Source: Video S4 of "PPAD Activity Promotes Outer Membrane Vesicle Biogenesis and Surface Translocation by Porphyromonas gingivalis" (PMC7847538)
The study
The authors compare Porphyromonas gingivalis strain 381, an anaerobic oral bacterium long described as nonmotile, with a mutant lacking ppad, the gene for its secreted peptidylarginine deiminase (an enzyme that converts arginine to citrulline). They ask how the bacterium switches between sessile growth and moving over a surface.

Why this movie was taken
It is the parent-strain recording, to be compared with a similar one of the mutant. A tiny dot of cells on a coverslip was inverted onto soft agar (Todd-Hewitt broth, 0.3% agar) in a chamber slide and imaged at the agar-coverslip interface, inside an anaerobic chamber. Phase contrast, 100x objective, no fluorescent marker. Single panel, labelled "P. gingivalis 381". Recorded about 120 h after the start of incubation; stated length 60 s, interval 15 ms, 29 frames/s. The printed clock runs from 00:00.0 to 01:00.0, read here as minutes and seconds. A scale bar is drawn, but its value is not legible.

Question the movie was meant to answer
What do the bacteria do at this interface over one minute, and does it differ between places in the field?

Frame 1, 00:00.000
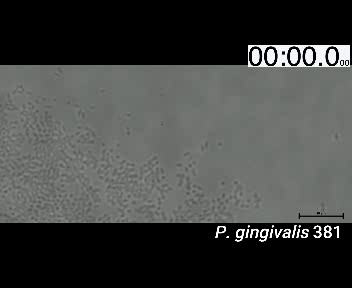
Porphyromonas gingivalis strain 381 is spreading, or has spread, as a colony squeezed between glass and soft agar, though a single frame cannot show whether any cell is moving. Each short rod or coccobacillus stands out in phase contrast by its own refractility. The species has no flagella and lives anaerobically on peptides, which its secreted gingipain proteases release. The type IX secretion system exports the gingipains and PPAD. In gliding relatives such as Flavobacterium, a related secretion machine with a proton-driven motor moves surface adhesins and pulls the cell along; whether something similar works here is not something this movie can settle. This parent strain still has PPAD, so it gives the baseline for asking whether citrullination influences the choice between staying put and moving.

After about 120 h, the cells form a crowded population, with individual bodies still resolvable, that thins into a ragged margin with lobes and gaps. Small groups and single cells lie beyond it, and one or two sit far out on otherwise bare surface. Growth, active migration, fluid flow or the original deposit could each have produced this pattern. The coming minute, far too short for much division, should separate true displacement from Brownian jiggling, and the packed interior can be compared with the sparse edge.

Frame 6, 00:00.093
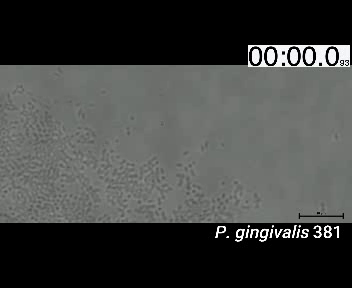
A few loosely held *P. gingivalis* cells are already shifting while most of the packed population keeps its arrangement, so freedom to move depends on how each cell is held. One isolated cell off the margin moves outward by rather more than half a cell length, yet the pair just beside it stays put. A single ahead of the upper margin shifts by about a cell length in another direction. The crowd is not locked everywhere either: one cell in a small clearing inside a packed lobe slides about a cell length across it.

Such differing directions argue against one shared current or stage drift. The mobile cells are probably weakly attached or unattached in a thin liquid film and knocked about by Brownian motion, while the still ones are probably held by adhesion to the surface or each other, or by confinement. The printed clock stays at zero while the first shifts occur, so no speed can be calculated and gliding cannot be judged from the distance covered. Directed motility would require persistent travel, which this interval is too short to test.

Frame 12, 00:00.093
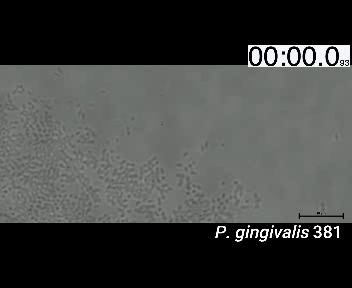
The mobile *P. gingivalis* cells pause for most of this short interval, and the packed cells keep the same neighbours and orientations. The loose cell that had just moved off the margin is almost stationary, and the pair beside it also holds its place. Only at the very end do small shifts appear: the cell in the clearing inside the packed lobe starts back the way it came, and a cell at the tip of the lobe nearest the pair moves by a fraction of its length.

The loose cell's first jump has therefore not continued as a steady run, which fits intermittent Brownian displacement or a cell briefly held by the surface. It does not exclude gliding. Cells shift while the printed clock repeats the same reading, so again no speed can be calculated. Stillness in the interior still probably reflects adhesion or crowding, but longer tracking is needed.

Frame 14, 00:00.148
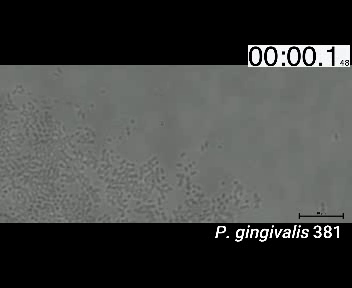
The packed *P. gingivalis* cells stay essentially fixed over these 55 ms of printed time, while several cells at the margin move. The loose cell beside the stationary pair reverses, coming back toward the pair by about two thirds of a cell length, and the cell at the tip of the nearest lobe slides sideways by about half a length. Singles ahead of the upper margin shift too, each in its own direction. Reversal after a pause fits Brownian motion of a weakly held cell better than a run, although so short a track cannot exclude active movement.

The lone cell far out on bare surface holds its position and orientation to within a fraction of its width. Crowding therefore cannot be the only thing that keeps a cell still. This one is probably stuck to the glass or agar, or pinned in a film too thin to let it drift, since a freely suspended cell of this size would be expected to jiggle at least slightly. Mobility so far depends on each cell's attachment as well as its distance from the packed mass.

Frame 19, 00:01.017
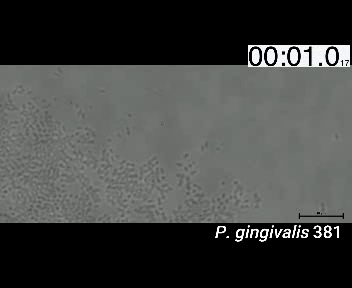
The loosely held *P. gingivalis* cell beside the stationary pair keeps coming back inward and ends slightly nearer the pair than where the movie began, so its first outward step has been undone. It moves in uneven steps, and the pair never responds, so a shared current is unlikely. Out and back within about a second is what simple jiggling would produce, and it leaves no sign of a run, though slow or reversing active movement remains possible.

Other weakly held cells move as well. A single farther back along the margin shifts by more than a cell length. Inside the packed lobe, the cell in the clearing has crossed back and approaches two neighbours on its far side. The rest of the packed population and the far outlying cell remain fixed for almost a second, strengthening the case for adhesion or confinement.

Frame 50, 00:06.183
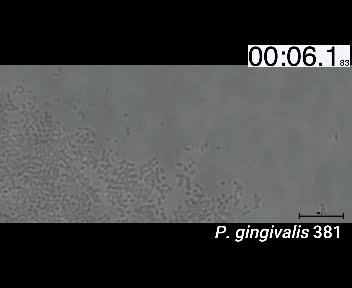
Loosely held *P. gingivalis* cells keep moving locally, and one becomes fixed: the wandering cell in the clearing of the packed lobe settles against two neighbours by about 00:02 and stays there. It has probably adhered to them or wedged into place, so a cell here can pass from loose to held within seconds.

At the margin, the cell at the tip of the lobe nearest the stationary pair turns repeatedly, then steps just over a cell length into the gap and lies across it. The loose cell beyond the pair ends within a fraction of a length of its start. Two or three cells at the foremost lobe swing together through a wide angle without travelling, and singles ahead of the upper margin shift in different directions.

A *Flavobacterium* cell gliding straight on glass at about 1.7 µm per second (PMC8986121) would have covered several cell lengths, and no cell here is seen to do so. Small net displacements and turning on the spot better suit Brownian motion hindered by surface contact, though slow or reversing active motion remains possible. The other packed cells keep their arrangement, and the distant outlier stays fixed, so firm attachment occurs even without neighbours.

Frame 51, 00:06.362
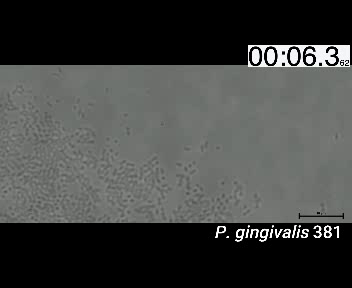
The *P. gingivalis* population shows no clear rearrangement over these 0.18 s. The packed cells keep their neighbours and the lobed margin its outline, while the loose cell beside the stationary pair stays where its wandering had brought it, to within a fraction of a body length. This is another pause rather than the start of a sustained run, as expected if surface contact intermittently hinders a weakly held cell. The interval is too short to exclude slow gliding, which at the *Flavobacterium* speed would carry a cell less than half a micrometre.

The distant outlier also keeps its position and orientation. It looks slightly thinner and fainter, but compression could cause that, so it is not evidence of tilting or detachment. Its continued fixation without neighbours still points to adhesion or pinning in a thin film, and nothing here separates those two.

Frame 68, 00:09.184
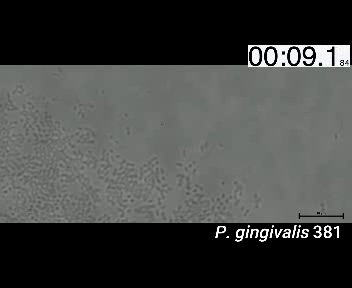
Loosely held *P. gingivalis* cells continue to make short, unsustained excursions. The lobe-tip cell that had stepped into the gap swings through roughly three quarters of a right angle and drops back toward the lobe, so its outward step is not kept up either. It remains in view throughout, turning as though one part of it stays in contact while the rest is free.

The loose cell beyond the pair moves outward by a little less than a cell length, in a different direction, and the cells at the foremost lobe swing a little further without leaving their place. None covers the several micrometres expected of steady *Flavobacterium*-like gliding, so hindered Brownian motion remains the better fit. Turning in place also suits a cell held at one point, perhaps by fimbriae, although the movie cannot show the attachment.

The packed cells, pair and distant outlier hold their places, probably through adhesion.

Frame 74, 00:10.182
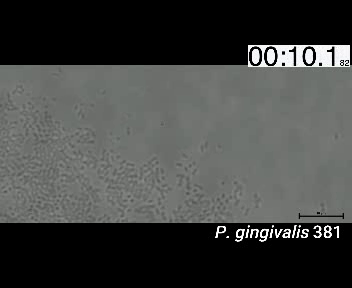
Loosely held *P. gingivalis* cells keep shifting along the margin in this second, while packed cells keep their neighbours, the lobes keep their outlines and the stationary pair does not move. The loose cell beyond the pair comes back inward by less than half a cell length, reversing its last excursion. Two cells in the bay farther back along the margin edge outward by half a cell length or more, and a single ahead of them fades strongly without clearly moving away, probably by tilting or leaving focus. Opposite directions at the same moment again rule against a current.

The distant outlier keeps its position and orientation to within a fraction of its width. About ten seconds without net displacement makes steady gliding by this cell very unlikely, since even a slow glider at a tenth of the *Flavobacterium* speed should have advanced visibly. Adhesion or pinning remains the likely cause, but its stillness says nothing about whether the strain can move under other conditions.

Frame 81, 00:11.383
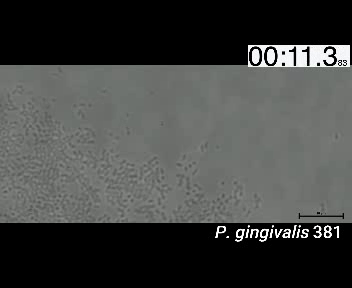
Weakly held *P. gingivalis* cells keep shifting at the margin, while attached cells stay put. The loose cell beyond the stationary pair moves inward by less than half a cell length, continuing the return from its outward excursion, and the pair does not follow. The cell at the tip of the nearest lobe turns through most of a right angle almost on the spot. Displacement and turning with little travel suit a cell held at one point or hindered by the surface, rather than steady gliding, though brief active movement remains possible.

In the bay farther back along the margin, the two cells that had edged outward stay beyond the lobe, so at least some loose cells have come from its rim. The packed cells and distant outlier show no clear displacement, consistent with adhesion or pinning.

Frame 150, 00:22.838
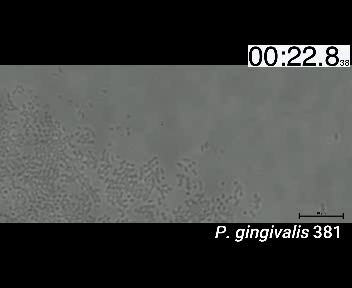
Loosely held *P. gingivalis* cells along the margin rearrange over 11.5 s, while the attached population does not advance. In the bay between lobes, two cells work their way outward by one to two cell lengths until they lie close to a stationary pair ahead of them. Nothing shows whether they drifted or pushed themselves. The loose group off the upper margin spreads out, and a rod on the inner side of the lobe nearest the gap swings through a wide angle. At the foremost lobe, a round body separates from the rod beside it. Cells parting, or one pair drifting and tilting, would look alike.

The loose cell beyond the stationary pair stays visible as one body and wanders within about two cell lengths, ending just over one length from its start. A free cell of this size should diffuse several micrometres in this time, so it is probably restrained, perhaps by a flexible tether such as fimbriae, by surface contact or by close confinement.

The lobes show no advance of even about a cell length, arguing against rapid collective spreading. The distant outlier has now held its place and orientation for about 23 s, as expected for firm adhesion or pinning.

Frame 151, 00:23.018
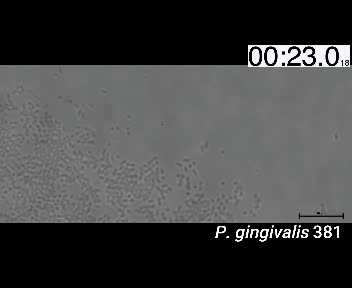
The *P. gingivalis* population stays essentially fixed over these 0.18 s: packed cells keep their neighbours, the lobes keep their outlines, and the stationary pair holds its place. The loose cell beyond the pair looks more compact and distinct, but cells all over the field sharpen at the same moment, so this is a compression refresh rather than tilting or a change of depth. Its net displacement is only a fraction of its length.

The distant outlier keeps its position and orientation to within a fraction of its width, as expected for adhesion or pinning. Even steady *Flavobacterium*-like gliding would carry a cell less than half a micrometre in this time, so this interval adds little to the choice between hindered Brownian motion and slow active movement.

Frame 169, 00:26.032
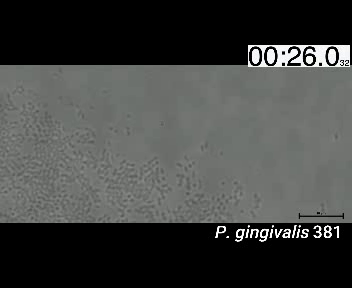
Loosely held *P. gingivalis* cells remain restless in these three seconds, while the attached population does not rearrange. The cell beyond the stationary pair makes a short trip back toward its earlier position, under a cell length, and returns, ending less than half a length from where it began. The cell at the tip of the nearest lobe turns repeatedly in place, and the round body at the foremost lobe shifts by more than half a cell length.

Three seconds is long enough for steady *Flavobacterium*-like gliding to carry a cell several micrometres, and for a freely diffusing cell to wander farther than this. Repeated returns to the same small area suggest restraint by a tether, surface contact or close confinement, rather than simple suspension. The packed cells keep their neighbours and the lobes do not advance, while the distant outlier has held its place for about 26 s, consistent with adhesion or pinning.

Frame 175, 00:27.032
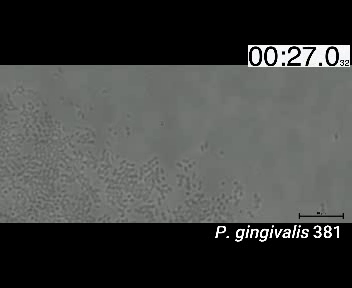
Most of the *P. gingivalis* population does not change during this second, but some weakly held cells still move. The cell at the tip of the lobe nearest the stationary pair turns through about 60 degrees with a small shift, a rod at the foremost lobe moves by up to a cell length, and the cells in the bay farther back jostle. These movements have no common direction.

The loose cell beyond the pair is quiet, moving a fraction of its length. A freely suspended cell of this size would typically diffuse about a micrometre in a second, so it is probably held, by surface contact or a tether. One cell's pause while its neighbours move suggests that restraint changes cell by cell.

The packed cells keep their neighbours, and the distant outlier keeps its position and orientation, extending its fixation to about 27 s. Whether the shifts are passive or active cannot be told from their size alone.

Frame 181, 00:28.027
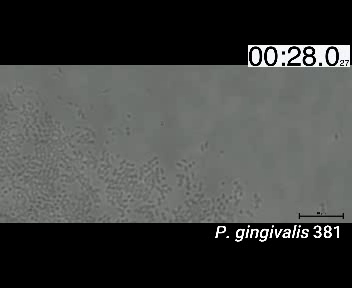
The *P. gingivalis* margin is quieter for this second, with small shifts and no new position. The lobe-tip cell and the cells in the bay move by half a cell length or less, and the loose cell beyond the stationary pair by only a fraction of a length. The packed cells keep their neighbours, the lobes neither advance nor retreat, and the pair holds its position.

The loose cell has now stayed within about a cell length for some five seconds. A free cell of this size would usually diffuse a few micrometres in that time. Drag from the nearby glass and agar would reduce this, so close confinement could contribute alongside a tether or surface contact. The lack of a run also gives no support for steady gliding here, though it leaves rare or very slow active movement open.

The distant outlier has kept its place and orientation for about 28 s, still consistent with adhesion or pinning.

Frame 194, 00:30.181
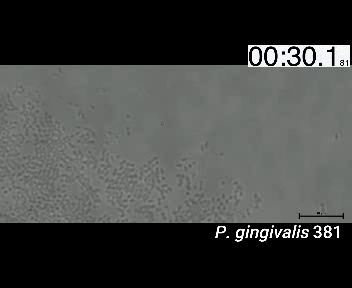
Weakly held *P. gingivalis* cells rearrange slightly over these two seconds, while the packed cells keep their neighbours and the lobes hold their outlines. At the foremost lobe, the round body closes most of the gap that had opened between it and the rod beside it. Partners drifting apart and back again suits weak contact better than a directed departure. The cells in the bay farther back shift again, and the loose cell beyond the stationary pair drifts outward by less than half a cell length.

A steady glider at the *Flavobacterium* speed would have advanced about four micrometres, and no cell that can be followed does so. The stationary pair stays put, and the distant outlier has kept its position and orientation for about 30 s, consistent with adhesion or pinning. Halfway through the minute, the attached population shows no net advance, so any spreading that built this margin is either finished, intermittent or too slow to see here.

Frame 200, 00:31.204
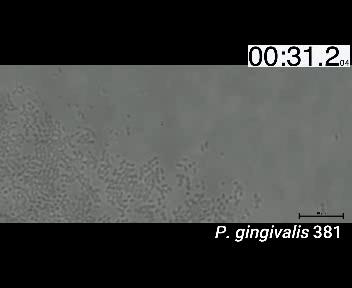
The packed *P. gingivalis* cells stay put for another second, and the lobes hold their outlines, but rods on the inner side of the lobe nearest the gap shift and turn where they border open space. Cells in the bay farther back move a little as well. Such cells have free surface on one side and neighbours on the other, so they are probably held over part of their length and jostled over the rest. The loose cell beyond the stationary pair moves only a fraction of its length, and the pair does not move.

The distant outlier keeps its position and orientation, extending its fixation to about 31 s. A cell held only at one end could still pivot, as the restless rods at the lobes appear to do, so its constant orientation suggests contact along much of its body or at several points, or close confinement between glass and agar.

The micrometre comparisons in my earlier notes use typical cell size as a ruler, because the scale bar cannot be read, and so are only approximate.

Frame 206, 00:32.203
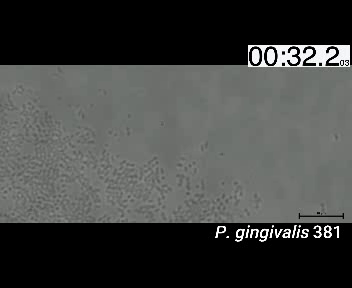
The *P. gingivalis* population makes only small shifts during this second. The packed cells keep their neighbours, the lobes keep their outlines and the stationary pair does not move. The cell at the tip of the nearest lobe shifts by less than half a cell length, and the loose cell beyond the pair by a small fraction of one, so whatever restrains it, whether a tether, surface contact or close confinement, probably still does.

The distant outlier keeps its position and orientation, now for about 32 s, and its slight changes in contrast are no larger than compression flicker. This adds to the evidence for adhesion or pinning without separating the two. The margin as a whole has changed at much the same rate since the start, so quiet seconds like this are pauses of individual cells rather than a loss of mobility across the population.

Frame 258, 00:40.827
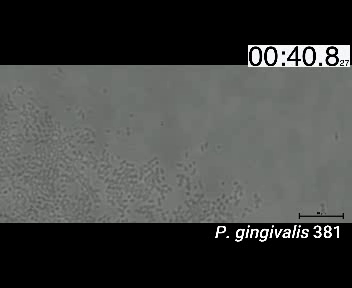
The loosely held *P. gingivalis* cell beyond the stationary pair makes its widest excursion, so whatever restrains it has slack or is not permanent. It drifts outward by about half a cell length, then returns past its starting place and ends about one and a half lengths from there, near where it lay in the first seconds. It can be followed throughout as a single body. Going out and coming back to the same small area over 8.6 s, when steady *Flavobacterium*-like gliding would carry a cell roughly 15 µm, fits confined or tethered Brownian motion, though reversing active movement remains possible.

Other weakly held cells also move in place: the rod on the inner side of the nearest lobe bends its long axis over toward the lobe and back, and the lobe-tip cell turns again. The packed cells keep their arrangement and the lobes do not advance. The distant outlier has now held its place and orientation for about 41 s, as expected for adhesion or pinning.

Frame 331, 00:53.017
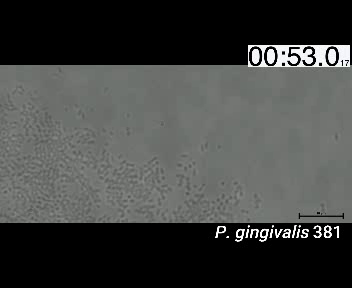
The *P. gingivalis* population shows only local movement of weakly held cells until about 00:48, with no collective advance. The loose cell beyond the stationary pair drifts outward by less than half a cell length and comes back almost to where it was. The lobe-tip cell turns again, the rod on the inner side of that lobe tilts outward, and a few singles ahead of the upper margin shift or fade. Turning and short returns without travel again fit hindered Brownian motion, although a motor that only jiggles a cell is not excluded.

From about 00:48 every cell stops at once, including the restless ones, while the printed clock runs on. The recording is repeating its last picture, so the final five seconds of this interval say nothing about the cells. Until then the lobes keep their outlines and the packed cells their arrangement, and the distant outlier has held its place and orientation for about 48 s, so adhesion or pinning lasts as long as the recording can show.

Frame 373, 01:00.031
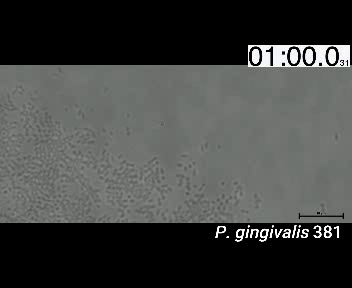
These last seven seconds carry no new information about *P. gingivalis*. Every cell, including those that had never stopped shifting at the margin, stays exactly where it was while the clock runs on, because the recording repeats the picture it reached at about 00:48. A sudden halt of the living cells would not also freeze the fine background.

Over the part that was recorded, behaviour did differ by place and by attachment: packed cells, the stationary pair and the distant outlier stayed fixed, while single cells and lobe-tip cells at the margin, and one in a clearing within a packed lobe, shifted and turned over short distances. Their confined, reversing movements suit hindered Brownian motion better than steady gliding, but cannot show whether the cell contributes energy. At about 120 h this parent strain therefore looks mainly sessile here, with a restless fringe. One minute cannot exclude slow spreading over hours, and whether PPAD contributes cannot be judged from this strain alone.

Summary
*P. gingivalis* 381 forms a crowded, mostly stationary population between glass and soft agar, with a lobed margin of restless cells. The species lacks flagella, so displacement here must come from diffusion, flow, growth or some surface-based motility. In the first second a loose cell near the margin steps outward by over half a cell length and returns, while the pair beside it stays put. By about 00:02 a cell wandering in a clearing inside a packed lobe settles against two neighbours and stays. The cell at the tip of the lobe nearest the pair turns repeatedly, steps into the gap by 00:06.2 and falls back by 00:09.2. Between 00:11.4 and 00:22.8 two cells in a bay of the margin edge outward by one to two cell lengths. The loose cell makes its widest excursion, out and back, between 00:32 and 00:40.8. Throughout, packed cells keep their neighbours, the lobes do not advance, and a distant lone cell holds its place and orientation. From about 00:48 the recording repeats one picture. Adhesion or confinement probably fixes most cells, while hindered Brownian motion is the simplest account of the few loose ones.

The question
The movie answers for about 48 s. Behaviour differs by place: the packed interior is fixed and the margin has nearly the same outline at 00:00.0, 00:30.2 and 00:48.0, whereas singles and lobe-tip cells at the fringe shift and turn all the time, at much the same rate throughout. Position is not the whole explanation, since the stationary pair and distant outlier stay fixed and a cell in a clearing within the crowd moved. The stillness is not simply compression: another recording of this strain, made while it was spreading, changes everywhere between pictures two seconds apart.

The movement is sub-diffusive. The loose cell's typical displacement is about 0.4 cell lengths after 1 s, 0.9 after 8 s and 1.1 after 17 s, and it never leaves an area about two cell lengths across. No cell is seen on a sustained run. The recording's own legend calls this sub-diffusive, cell-driven motility. The first part is visible here, but the second needs cells without energy as a control. The printed clock repeats over the first frames, so early speeds cannot be measured. In the matching mutant recording, at about 160 h, the interior is also fixed and a broader fringe is restless, but the different age and field prevent attributing this to PPAD.

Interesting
1. An isolated cell keeps its position and orientation for the 48 s recorded. *P. gingivalis* may adhere without neighbours, perhaps at several points, or be pinned in a thin film. I am confident of the stillness but not its cause. Gentle flow, deeper films and fimbrial (*fimA*, *mfa1*) mutants would help separate these.

2. Some loose cells wander over about a micrometre yet do not escape. In other work, cocci bound to glass vibrate by only tens of nanometres (PMC5491521), so ordinary short bonds seem too stiff; a long flexible tether, intermittent contact or a shallow pocket is more likely. A motor is also possible, since *Flavobacterium* cells with a partly blocked energy supply jiggled in place instead of gliding (PMC8986121). Confidence in the confinement is good for one cell and its cause is unknown. Uncompressed tracking of live, killed and fimbrial-mutant cells would test this.

3. A wandering cell inside the packed lobe stops for good when it meets two neighbours, which could be a direct view of a cell becoming sessile. One event cannot tell adhesion from wedging. Counting such captures in the parent and the *ppad* mutant would be informative, because that mutant attaches more and builds thicker biofilms in static culture (PMC6367333).

